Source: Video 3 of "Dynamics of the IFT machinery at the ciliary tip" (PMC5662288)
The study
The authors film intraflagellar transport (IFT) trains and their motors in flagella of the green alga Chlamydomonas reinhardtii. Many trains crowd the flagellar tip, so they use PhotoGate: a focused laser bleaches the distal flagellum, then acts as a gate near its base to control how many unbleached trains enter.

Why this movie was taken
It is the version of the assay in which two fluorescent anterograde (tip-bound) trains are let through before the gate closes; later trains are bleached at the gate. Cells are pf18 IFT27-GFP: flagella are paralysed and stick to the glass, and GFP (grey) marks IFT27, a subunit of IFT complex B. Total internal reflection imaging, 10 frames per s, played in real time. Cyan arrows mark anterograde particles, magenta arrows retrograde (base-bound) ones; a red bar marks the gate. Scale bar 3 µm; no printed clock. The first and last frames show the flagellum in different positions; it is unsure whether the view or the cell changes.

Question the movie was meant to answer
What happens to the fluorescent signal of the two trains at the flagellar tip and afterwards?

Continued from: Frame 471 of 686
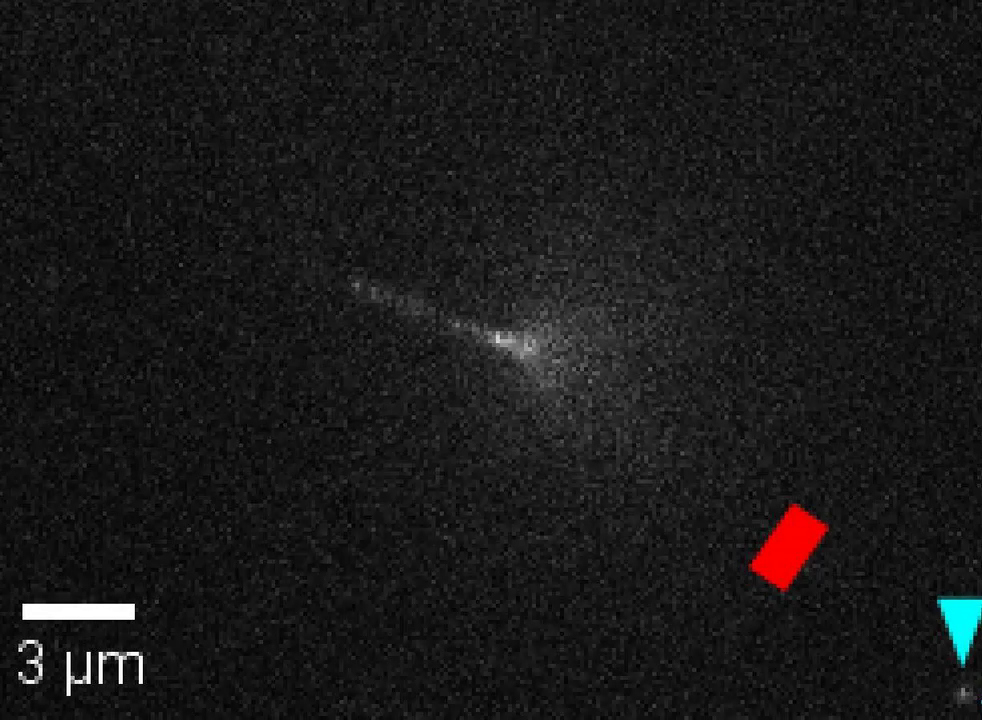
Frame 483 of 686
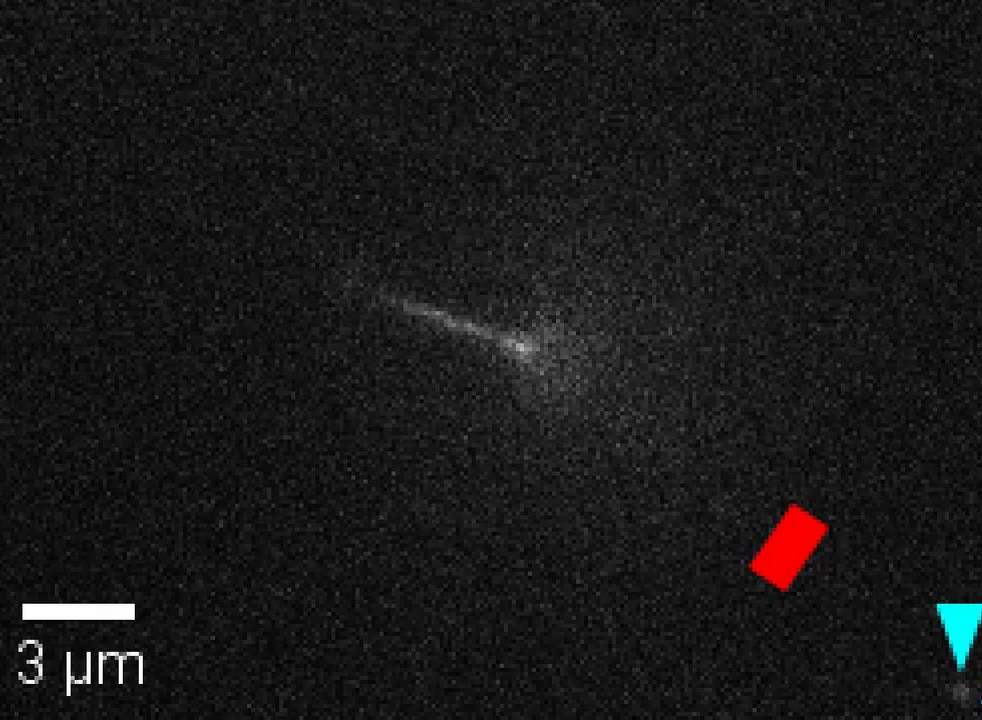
The flagellar tip is still holding the remaining labelled IFT-B, and no second return train is visible over this 0.4 s. The IFT27 spot recovers briefly, then ends fainter and more diffuse, without shifting basewards, and nothing appears between it and the gate. That range is close to its earlier flicker, so the dimming does not show a departure; photobleaching, a slight lift from the glass or a few unseen copies leaving could all contribute. The remainder has now stayed nearly 9 s since arrival, and a little over 3 s since the first load left.

In the sister flagellum, IFT27 goes from a bright spot near the base to a more even line along the first 3 µm or so, probably as trains spread along the shaft. A faint spot about 5 µm out comes and goes in one place, which fits a distal part touching and leaving the glass better than a travelling train.

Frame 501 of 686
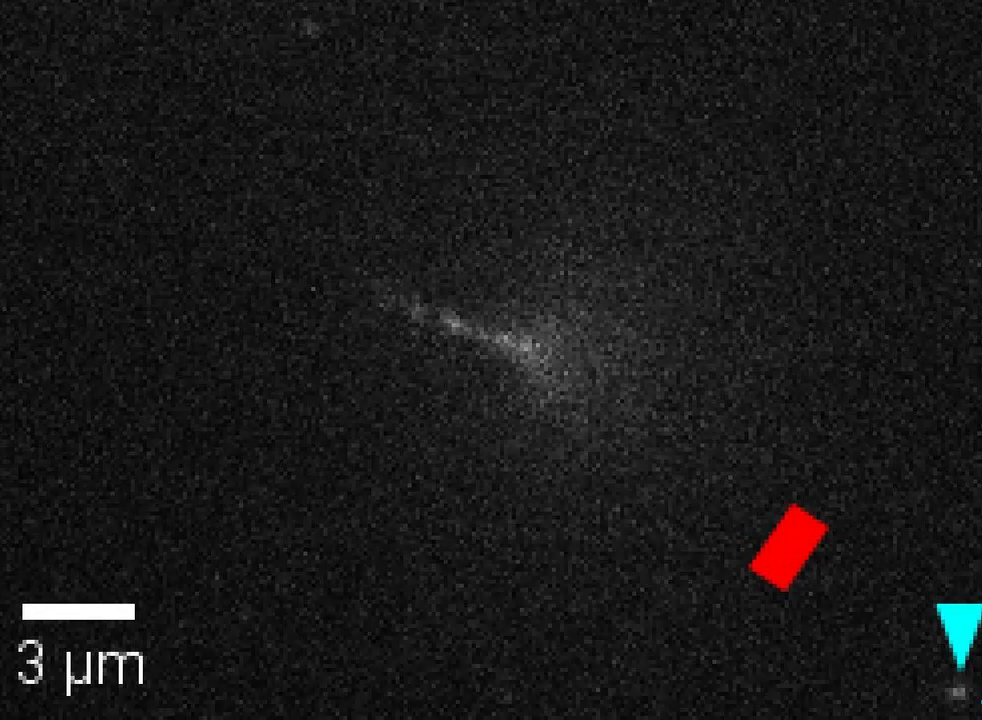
The flagellar tip is still retaining the rest of the labelled IFT-B, about 9.3 s after arrival and 4 s after the first load left. The IFT27 spot becomes compact and brighter again without moving, so its earlier fading was mostly flicker or a brief lift from the glass, not a lasting loss by bleaching or unseen departure. No spot appears between tip and gate, so the remainder is probably still waiting for a return train to form.

In the sister flagellum, IFT27 goes from a fairly even line to separate spots about 2 and 3 µm from the base. They may be trains or places where the shaft touches the glass; their direction cannot be read. A faint, distant spot also appears about 10 µm from the base, but it lies well off the line of the shaft and nothing connects them, so it is probably a particle drifting past rather than part of this cell. A brief, weak streak extends about 1 µm from the base toward the gate, possibly IFT27 in the proximal tested flagellum.

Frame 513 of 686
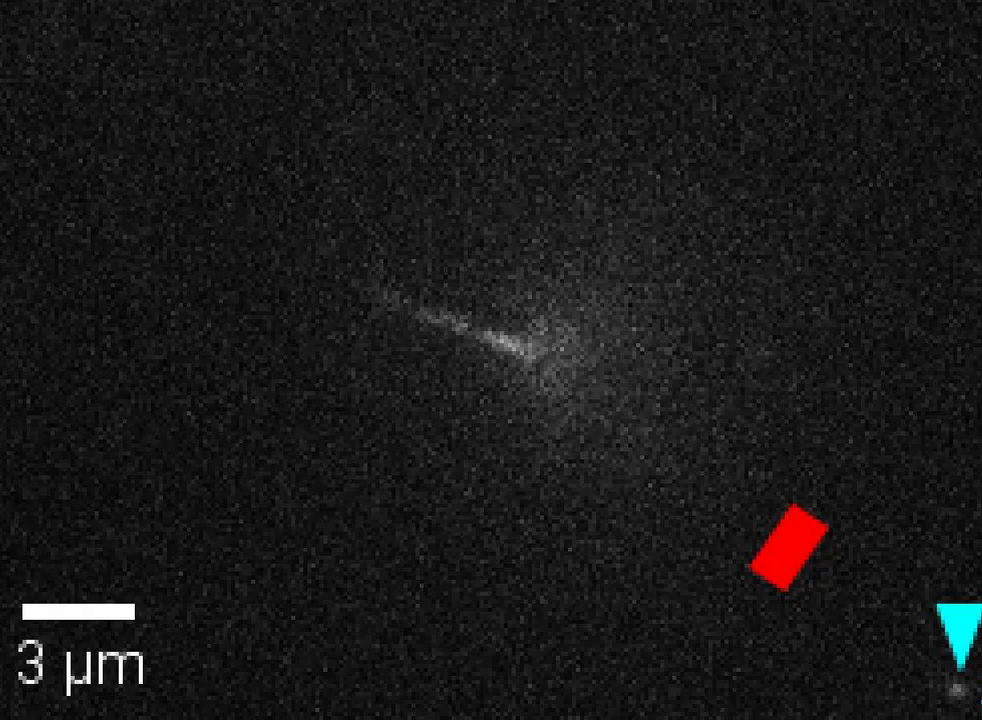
The flagellar tip is still holding the remaining labelled IFT-B, and no second return train has visibly left. The IFT27 spot dims sharply just before the end, then returns compact at the same place a tenth of a second later. It must therefore have stayed there, its signal lost only to flicker or a brief lift from the glass. Nothing appears between tip and gate. The remainder has now waited nearly 10 s since arrival and over 4 s since the first load left.

In the sister flagellum, IFT27 brightens and dims about 2 and 3 µm from the base without clear travel, and the first micrometre or so brightens at the end. These fixed positions fit paused trains, or places where the shaft touches the glass and passing trains light up, better than trains in steady motion.

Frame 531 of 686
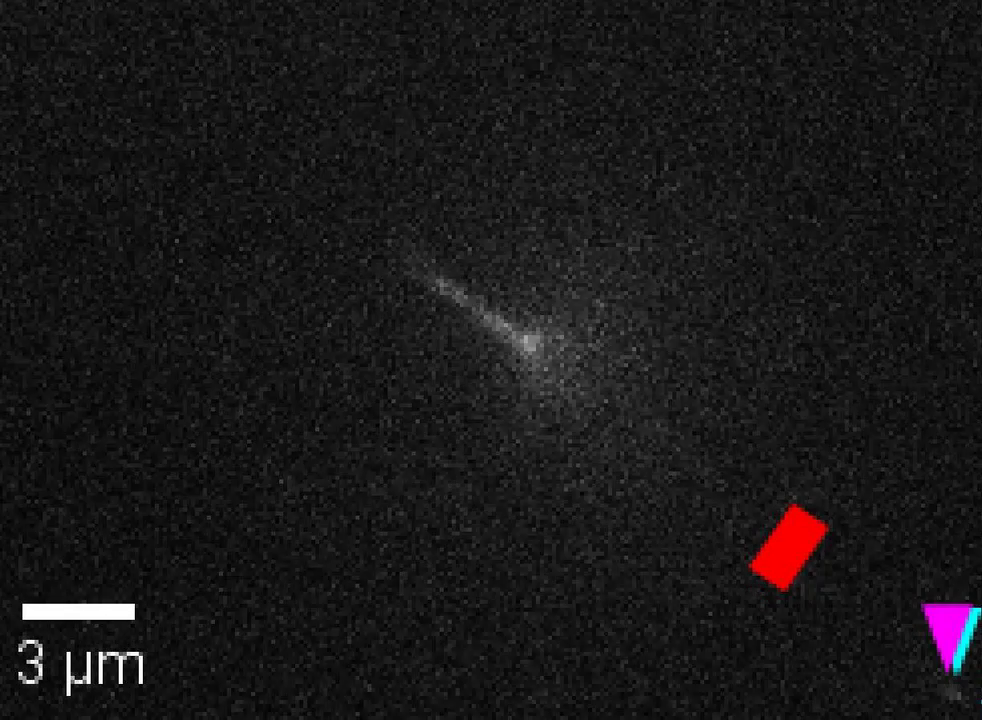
A second return trip is probably starting, in which IFT27 held at the flagellar tip begins to leave for the cell body. The retrograde mark now sits about 0.3 µm basewards of the tip mark, over a faint, diffuse IFT27 signal. That shift is near the limit of what light can resolve, so the call rests largely on the marking until the spot travels further. Nor can I yet tell whether any IFT27 stays behind. The tip spot has fallen to about a third of its usual strength over the last half second, more than after earlier flashes, but bleaching or lifting could contribute, so its weakness alone does not show a departure.

If confirmed, this train leaves about 10.3 s after arrival and nearly 5 s after the first. The IFT-B delivered by two trains would then be returning in separate, staggered loads, probably each awaiting its own active dynein-1b, though mixing remains unproven.

The sister flagellum swings about 15° around its base, probably as its adhesion to the glass shifts.

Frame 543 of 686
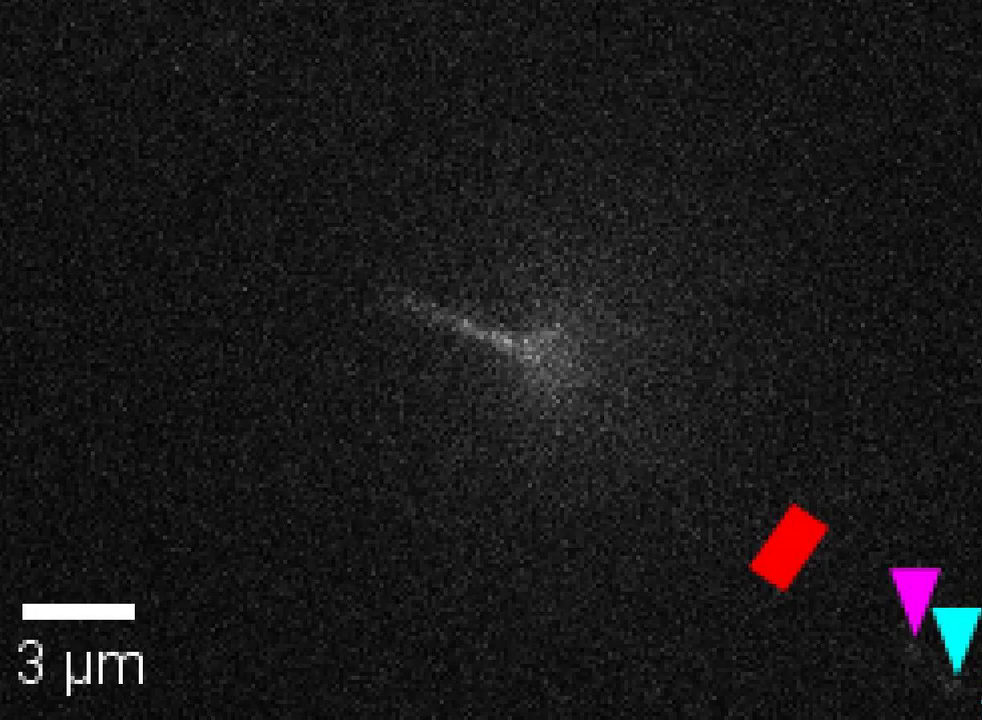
A second return trip is now under way, carrying another part of the labelled IFT-B away from the flagellar tip. A faint IFT27 spot under the retrograde mark ends about 1.5 µm basewards, well beyond the resolution limit that made my last call tentative. It covers this in about 0.4 s, an average near 3 µm/s, in the range of a dynein-1b-driven train. Most of the gain falls in the first half of the interval, but with only a few images of so weak a spot this unevenness may be poor localisation rather than a train slowing.

A weaker IFT27 signal persists at the tip, so this load probably has not taken everything either. If that holds, IFT-B from two trains is returning in at least three parts, more than intact one-for-one turnaround allows. This favours splitting, but cannot prove mixing.

The sister flagellum keeps its IFT27 and swings about 15–20° around its base, mostly at the end, probably through shifting adhesion.

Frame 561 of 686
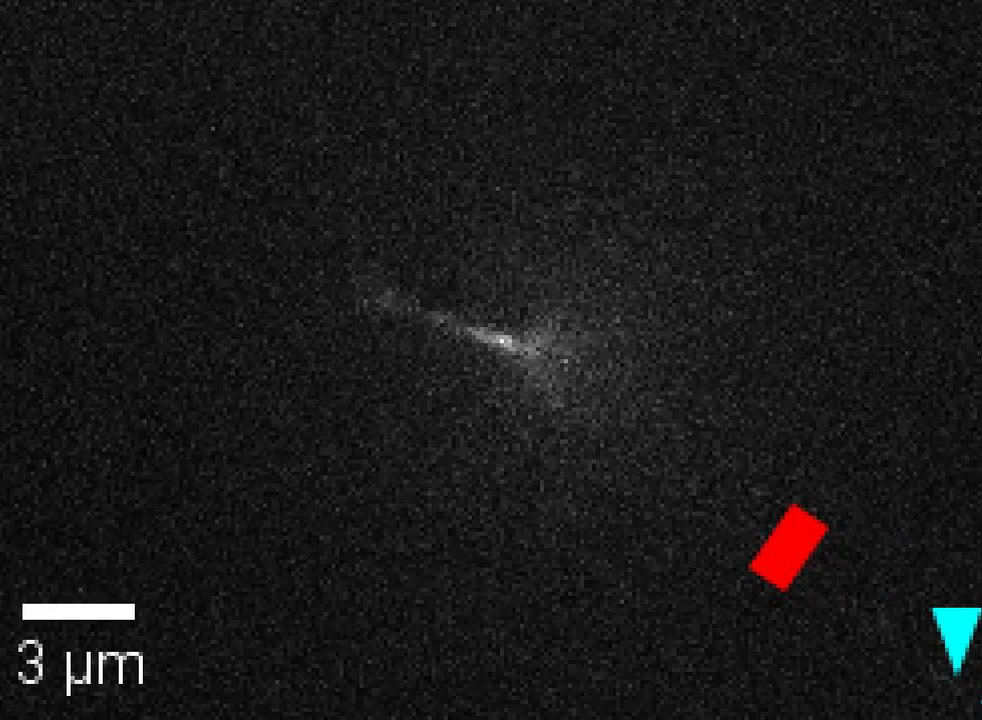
The second return train is carrying its IFT-B further toward the cell body. Its very faint IFT27 spot, followed largely by the retrograde mark, advances by about 1 µm over this interval to roughly 2.5 µm from the tip, still more than 3 µm short of the gate. That is about 2 µm/s overall, with a slow stretch spanning a gate flash and a quicker one after it; the spot is too weak to tell a real pause from poor localisation. In the last image neither spot nor mark can be placed, but a gap of a tenth of a second in so dim a train does not mean that it has stopped or fallen off.

The tip is still marked, and an IFT27 signal remains there, about a fifth of what the tip held before this departure. A retained third portion is therefore likely, though faint.

The sister flagellum shows several spots out to about 5 µm after the gate flash, then mainly one near its base, as IFT continues or its contact with the glass changes.

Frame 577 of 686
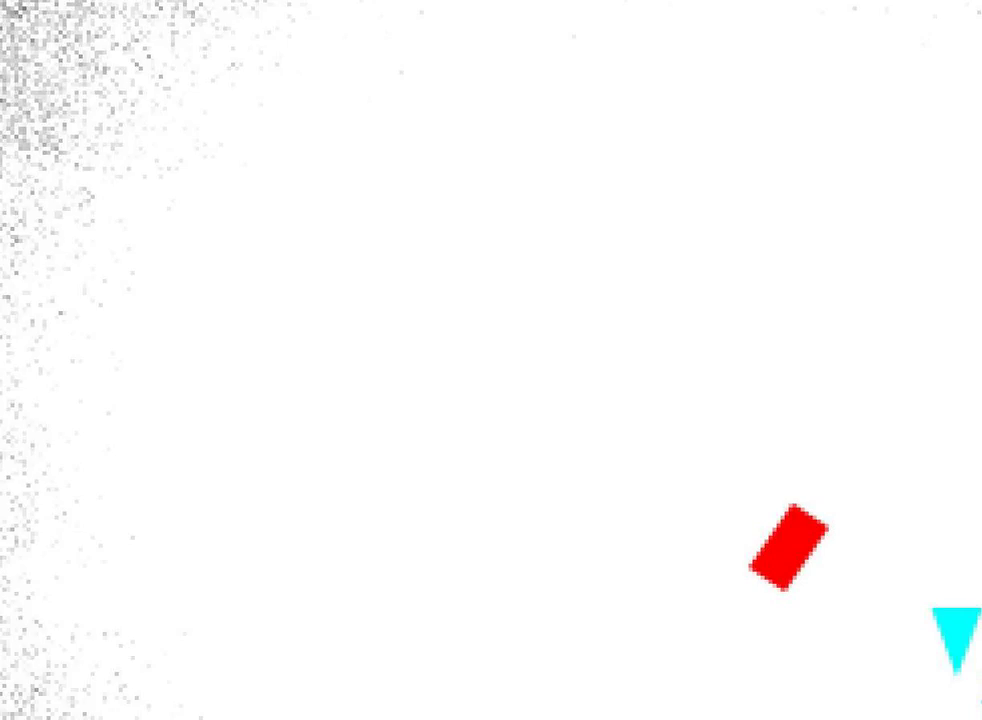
The second return train is still carrying its IFT-B toward the cell body. The retrograde mark resumes about 2.5 µm from the tip and ends about 3.3 µm from it, some 2.5 µm short of the gate. From departure to here it has travelled over 3 µm in 1.4 s, about 2.3 µm/s, similar to the first load. IFT27 under the mark is close to background for much of this stretch, so its step-by-step progress rests on the marking, and small hesitations cannot be told from poor localisation.

The marked tip still shows a weak IFT27 signal, so part of the pool has stayed behind. The gate flash then swamps the field, hiding this train's further journey.

Before that flash, the sister flagellum's visible length shrinks from about 4 to 3 µm while several IFT27 spots remain near its base. Its distal part is probably lifting off the glass, because bleaching at the gate cannot explain a loss that came before the flash.

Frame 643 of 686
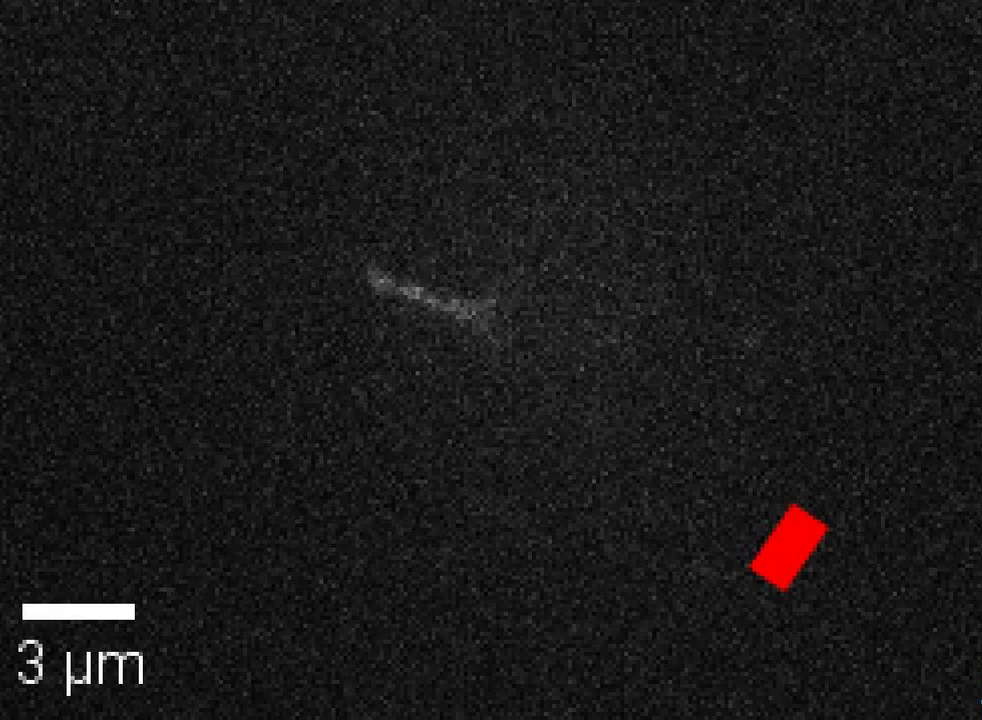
A third return trip clears the last visible labelled IFT-B from the tested flagellum. The weak IFT27 left at the tip is still there after the gate flash; then the tip mark gives way to a retrograde mark that starts at the tip about 12 s after the trains arrived, and travels about 3.4 µm toward the gate in 1.4 s, or 2.3 µm/s. A very faint IFT27 smear moves with it for the first 2 µm or so and then sinks into the background, so the rest of the trip rests on the marking. No load was seen reaching the base. Afterwards the tip and the stretch to the gate are dark.

Two trains went in and three staggered loads came out, about 5.4, 10.3 and 12 s after arrival, at retrograde train speeds. That is one more than intact one-for-one return allows, so IFT-B was split at the tip. Because both trains carried the same label, it cannot show whether their IFT-B was mixed.

The cell itself also shifts: within about 0.3 s the bright patch at the sister flagellum's base gives way to a diffuse glow nearer the gate, and only some 3 µm of shaft beyond it stays visible with its IFT27 spots. The cell probably rolled on its adhesions, lifting that base off the glass.

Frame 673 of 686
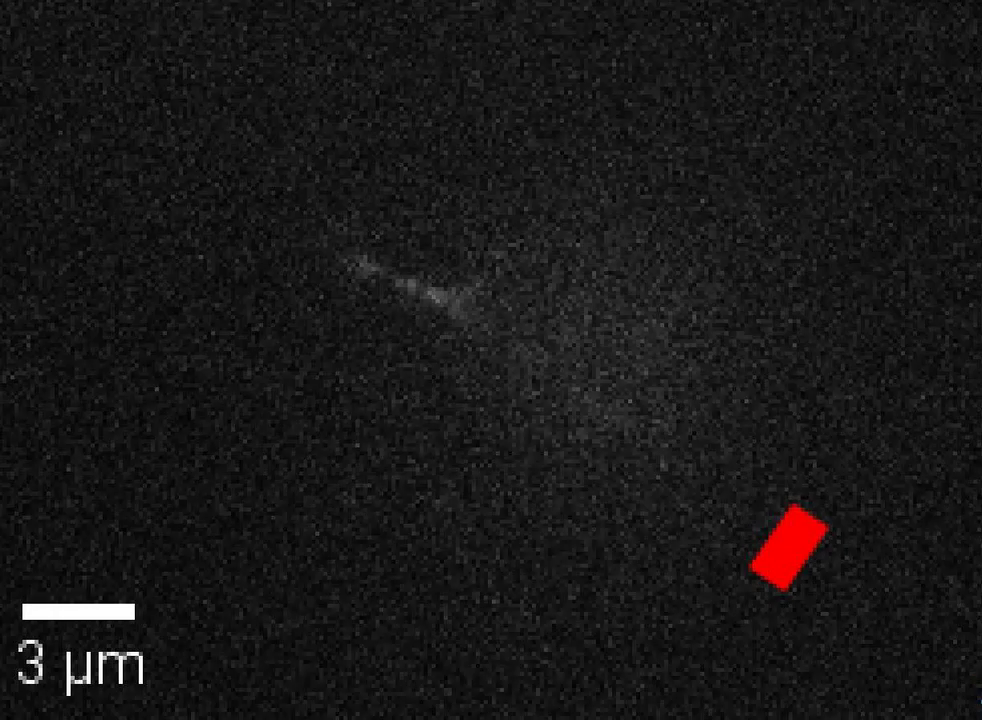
The tested flagellum shows no further IFT27 at its tip or along its shaft, so transport of the admitted, labelled IFT-B is over as far as can be seen. With so few copies left after bleaching, a faint remainder could still be present unseen.

A broad IFT27 glow strengthens between the sister flagellum and the gate, with a weak patch on the line of the tested flagellum, roughly 6–7 µm to the cell-body side of the gate. The glow is probably the cell-body pool, since most IFT protein lies in the cell body (PMC5451262), as the cell settles nearer the glass. The patch may be IFT27 gathered at the base of the tested flagellum; it lies well away from where the labelled loads were last followed, so it cannot be read as their arrival.

In the sister flagellum, IFT continues. Its brightest IFT27 spot drifts about 1.3–1.5 µm toward the glow over 0.8 s, about 1.7 µm/s, possibly a slow retrograde train. The visible shaft also shifts roughly 0.5–0.7 µm outward, probably through changing adhesion, so it has not simply moved with the spot.

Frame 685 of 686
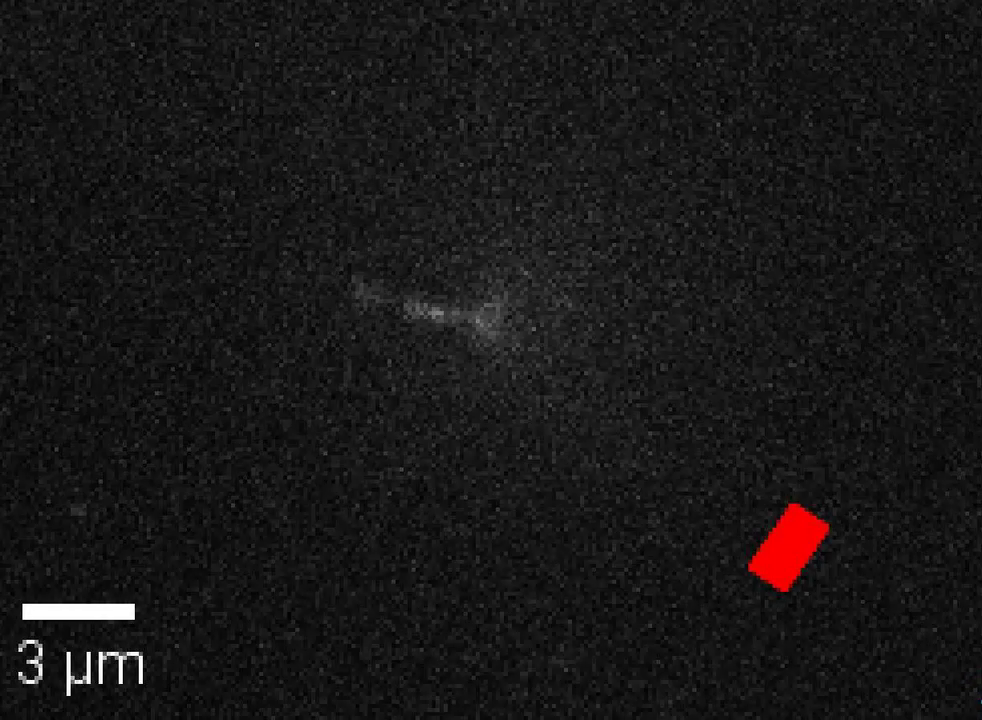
The tested flagellum stays cleared of visible labelled IFT-B to the end of the record, so no further departure appears. Two trains pooled their IFT27 at the tip, and it left in three staggered loads, the first two each leaving part of the pool behind. That shows IFT-B is split at turnaround and that release is not simultaneous; it cannot show mixing, since both trains carried the same label.

The sister flagellum still carries IFT27. Its bright spot sharpens at the base end, then broadens within about a tenth of a second, as expected if a retrograde train reached the base, though a change in contact with the glass would look the same. The shaft then swings about 10°, mostly within a tenth of a second, and the diffuse glow fades on the gate side and gathers around a small forked patch at the flagellar base. The cell is probably shifting on its adhesions. The patch may be IFT27 at the basal bodies, where other work finds a pool of IFT trains in assembly before entry (PMC5451262).

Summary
Intraflagellar transport carries IFT-B trains from the cell body to the flagellar tip. From other work, kinesin-2 drives the outward trip, trains are remodelled at the tip, and dynein-1b drives the return. IFT27-GFP reports only IFT-B, not the motors. Each recorded image fills three frames of the file, so 30 frames are 1 s and the whole record lasts 23 s.

From about frame 69 (2.3 s), two IFT27 trains moved outward at about 2 µm/s, 1.6 µm apart, the usual Chlamydomonas speed (PMC7652414). The leader stopped at the tip by about frame 205; the trailer caught up by about frame 223 (7.4 s). A third train following them vanished when the gate first fired. The pooled IFT27 stayed at the tip while flickering. Loads marked as retrograde left at frames 385 (12.8 s), 531 (17.7 s) and 585 (19.5 s), each moving at about 2.3–2.5 µm/s. The tested flagellum then stayed dark. The unbleached sister kept running IFT while its contact with the glass changed.

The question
The two trains pooled their IFT27 at the tip, held it, then released it in three staggered portions, about 5.4, 10.3 and 12 s after arrival. Three departures from two trains do not fit intact one-for-one turnaround and favour splitting of IFT-B. Companion recordings point the same way: one admitted train is followed by two marked returns, and three by four.

The movie answers this partly. Arrival and retention are clear (frames 159–363), as is the first return (385–423). The second (531–573) has a faint spot for much of its path. The third (585–629) has a very faint one for its first 2 µm and rests on the arrows after that. Mixing is not shown, because both trains carry the same label, and no load was seen reaching the base.

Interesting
1. The loads may be unequal. The tip spot stayed within its usual flicker after the first departure, fell to about a third just before the second was marked, and was about a fifth afterwards, until the third left. The fall is clear; whether it is IFT-B leaving, bleaching or the tip lifting is not. A steadier tip and counting of IFT27 copies per load would test this.

2. Most labelled IFT27 outlasted the first departure by nearly 5 s, while the sister kept moving trains. Release may be limited by assembly of each return train or activation of its dynein-1b. The retention is clear; the cause is a guess. Imaging IFT27 with labelled dynein-1b, or partly inhibiting dynein, would test it.

3. A very faint, unmarked IFT27 patch sat about 1.2 µm short of the tip in the first seconds after arrival (frames 235–263, fading later). It could be IFT-B shed before the end of the track, an early small return that stalled, or a trace of the unbleached background. I am fairly sure that it is there, unsure what it is. A brighter label and repeats would show whether arriving trains regularly leave material behind.

